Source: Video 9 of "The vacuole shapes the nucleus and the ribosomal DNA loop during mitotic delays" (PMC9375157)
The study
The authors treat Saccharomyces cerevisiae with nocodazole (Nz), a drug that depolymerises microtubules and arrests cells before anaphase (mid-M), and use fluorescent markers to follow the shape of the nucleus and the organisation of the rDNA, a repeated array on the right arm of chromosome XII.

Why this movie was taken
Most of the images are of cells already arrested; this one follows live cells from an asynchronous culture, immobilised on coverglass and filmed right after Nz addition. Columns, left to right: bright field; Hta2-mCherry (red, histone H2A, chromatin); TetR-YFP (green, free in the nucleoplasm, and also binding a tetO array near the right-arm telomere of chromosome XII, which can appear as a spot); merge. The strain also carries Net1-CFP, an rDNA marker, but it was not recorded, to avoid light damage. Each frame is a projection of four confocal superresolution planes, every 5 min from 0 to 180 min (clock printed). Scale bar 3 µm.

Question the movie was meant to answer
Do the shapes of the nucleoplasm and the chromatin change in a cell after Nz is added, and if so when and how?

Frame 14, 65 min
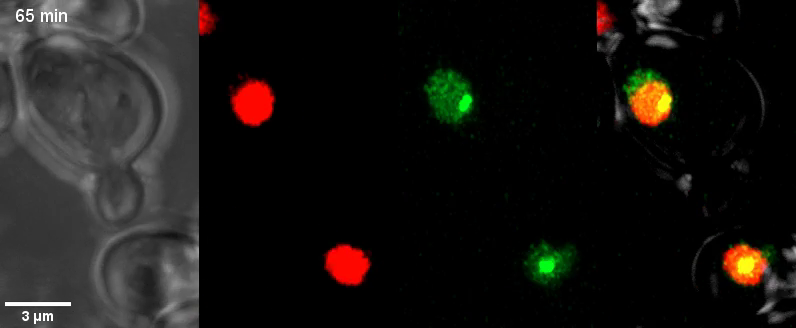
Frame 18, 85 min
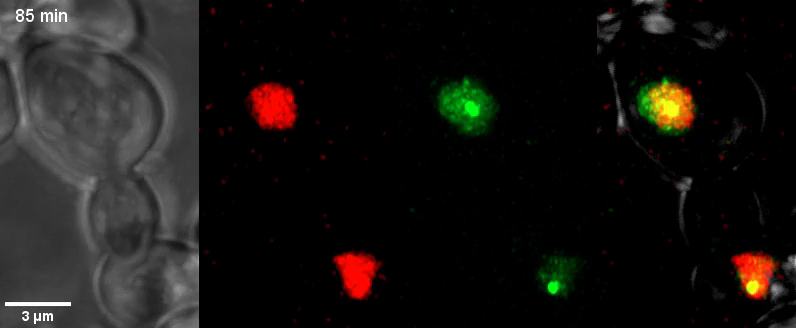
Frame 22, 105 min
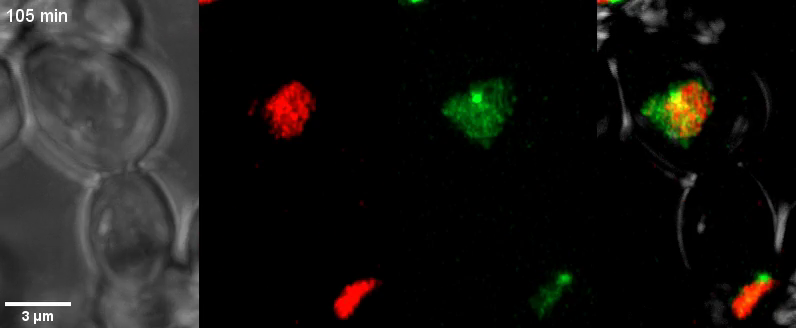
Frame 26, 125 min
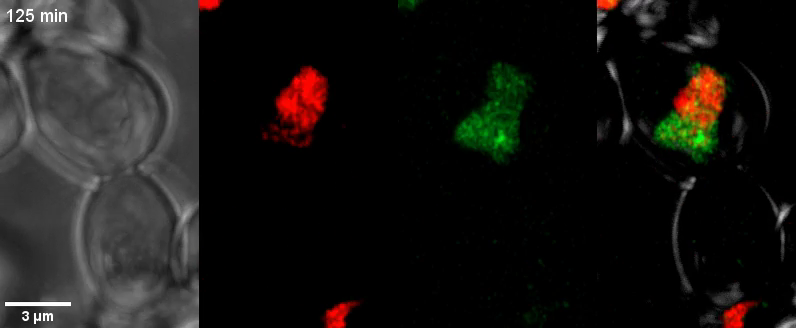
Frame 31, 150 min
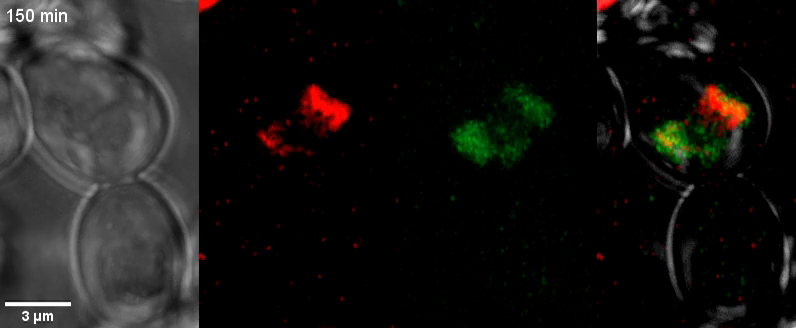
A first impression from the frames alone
Nucleoplasm expands into an Hta2-poor lobe while bulk chromatin hardly spreads. Seen: after staying near 6 µm² to 85 min, projected TetR area rises to nearly 8 µm² by 105 and nearly 12 µm² by 125, while Hta2 stays mostly on one side. A small Hta2-poor sector on the same nucleus precedes it from about 10-40 min, and a cap is visible at 55-65. Known: in other work envelope growth continues during mitotic arrest and is often placed beside the nucleolus. Inference: the lobe may grow from the pre-existing nucleolar sector, so the envelope is remodelled locally and not around all the chromatin.

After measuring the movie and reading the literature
Arrested yeast nucleus bulges on its chromatin-poor side
In one yeast cell treated with a microtubule drug, the nucleus grew a one-sided, chromatin-poor bulge from about 85-90 minutes, most likely the bulge beside the nucleolus that the source paper describes; this movie cannot show that it grew from the small chromatin-poor cap seen earlier.

Budding yeast keep their nuclear envelope in mitosis, and it is known to go on growing when mitosis is held up. The finding says that in one nocodazole-treated cell the nucleoplasm bulges while bulk chromatin stays compact, and that the bulge may grow from an existing nucleolar sector.

What is missing comes first. This movie has no rDNA, envelope or vacuole marker and only four planes, so the nature of the lobe, its true surface and its cause are untested here. The one test of inheritance that could be run, following the early cap into the lobe, failed: the cap holds its direction in 20-65 min but turns by 50-99° per frame at 70-85 min.

The observation holds in 1 of 1 suitable cell. Projected TetR area is 4.3 µm² at 40-80 min, 6.0 at 90-105 and 8.8 at 125; the rise begins at 85-90 min at three thresholds. Hta2 area is unchanged to about 105 min and then rises 1.3-1.4x. The lobe has about a tenth of the main Hta2 signal. The chromatin is not untouched: its outline loses roundness from 85-95 min, so I withdraw the claim that it deforms later. Area doubling is not surface doubling: integrated TetR rises about 1.5x, its median falls, and area returns to 5.6 µm² by 175-180 min. Flattening probably contributes. The frame at 120 min is a signal drop.

Video 7 supplies a marker in 1 of its 2 cells. Net1 lies outside the main Hta2 mass in 18 of 18 detections to 100 min (21 frames), and the Sec61-bounded extension forms on that side. Later Net1 moves closer and once overlaps the chromatin. The upper cell is ambiguous, Video 8 is static and Video 10 cannot test it.

The source paper already has this. It states that the envelope expands next to the nucleolus (Fig 8A), finds rDNA one-sided in most cashew nuclei (Fig 5C), cites the earlier nucleolar flare, and shows that fatty-acid synthesis is needed (Figs 7I and S7J). A later review says the same. The original flare papers could not be opened.

What remains is small: the legend puts the change after 110 min, and in the pixels the nucleoplasm is already larger and one-sided at 85-90 min. That is a timing correction in one cell. Local membrane growth at the nucleolus is the best explanation, at about 85%, but its cause is inferred from other cells. The finding is real and ordinary.

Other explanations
1. Flattening or tilting of a nucleus of constant surface: about 10% as sole cause, likely a contributor. For: TetR median falls about 25%, area doubles more than integrated signal, and it reverses late. Against: outline becomes concave (solidity 0.84), and offset direction is steady from 90 min. The decisive test, 3D surface, cannot be run.
2. Vacuole pressing on the nucleus as the main driver instead of local membrane supply: about 15% (overlaps with the best explanation as a contributor). For: about 7:1 vacuole juxtaposition of extensions, squeezed nuclei in Fig S5E-F, and flattened Hta2 against vacuoles in Video 10. Against: Fas1 depletion and cerulenin give round nuclei (Figs 7I, S7J). No vacuole marker here.
3. Lobe away from the nucleolus: about 5%. Untested in this cell; population data make it unlikely (rDNA one-sided or across, Fig 5C).
4. Bleaching, saturation or focus only: under 3%. Onset holds at three thresholds.
5. Chromatin compaction in an unchanged nucleus: under 3%. TetR area changes, Hta2 area does not shrink consistently.

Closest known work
Nearest opened: PMC9375157 (the source): same movie, same phenomenon and same model. Left as new: only the numbers and an onset about 20 min earlier than the legend, in one cell.
PMC10298490 (opened in passages; later review overlapping the same authors): in mitotic delay the envelope expands at the nucleolus and flares extend away from bulk chromatin. Same location and arrest; no single-cell timing in the passages read.
PMC12090705 (opened in passages): deformations localise to nucleolus-associated envelope in Nem1 depletion and G2/M arrest. Same location, different main trigger.
Not readable, so not tests: Witkin 2012 PMC3381997, Campbell 2006 PMC1415286 and the 2016 review PMC6260970; known only through titles and citing text.

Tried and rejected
- My earlier statement that the lobe appears before the chromatin deforms: tested and withdrawn. Hta2 outline loses roundness at 85-95 min too; only Hta2 area lags.
- Continuous angular tracking of cap into lobe: failed at 70-85 min.
- Integrated TetR as volume: four planes, bleaching and a saturated tetO spot make it loose.
- Video 7 upper cell: Net1 sparse, segmentation fails after 115 min.
- Main-movie lower cell as second case or control: no bud visible, leaves field.
- Direct numerical direction of the Video 7 extension: weak-Hta2 angle too noisy, so judged by eye.

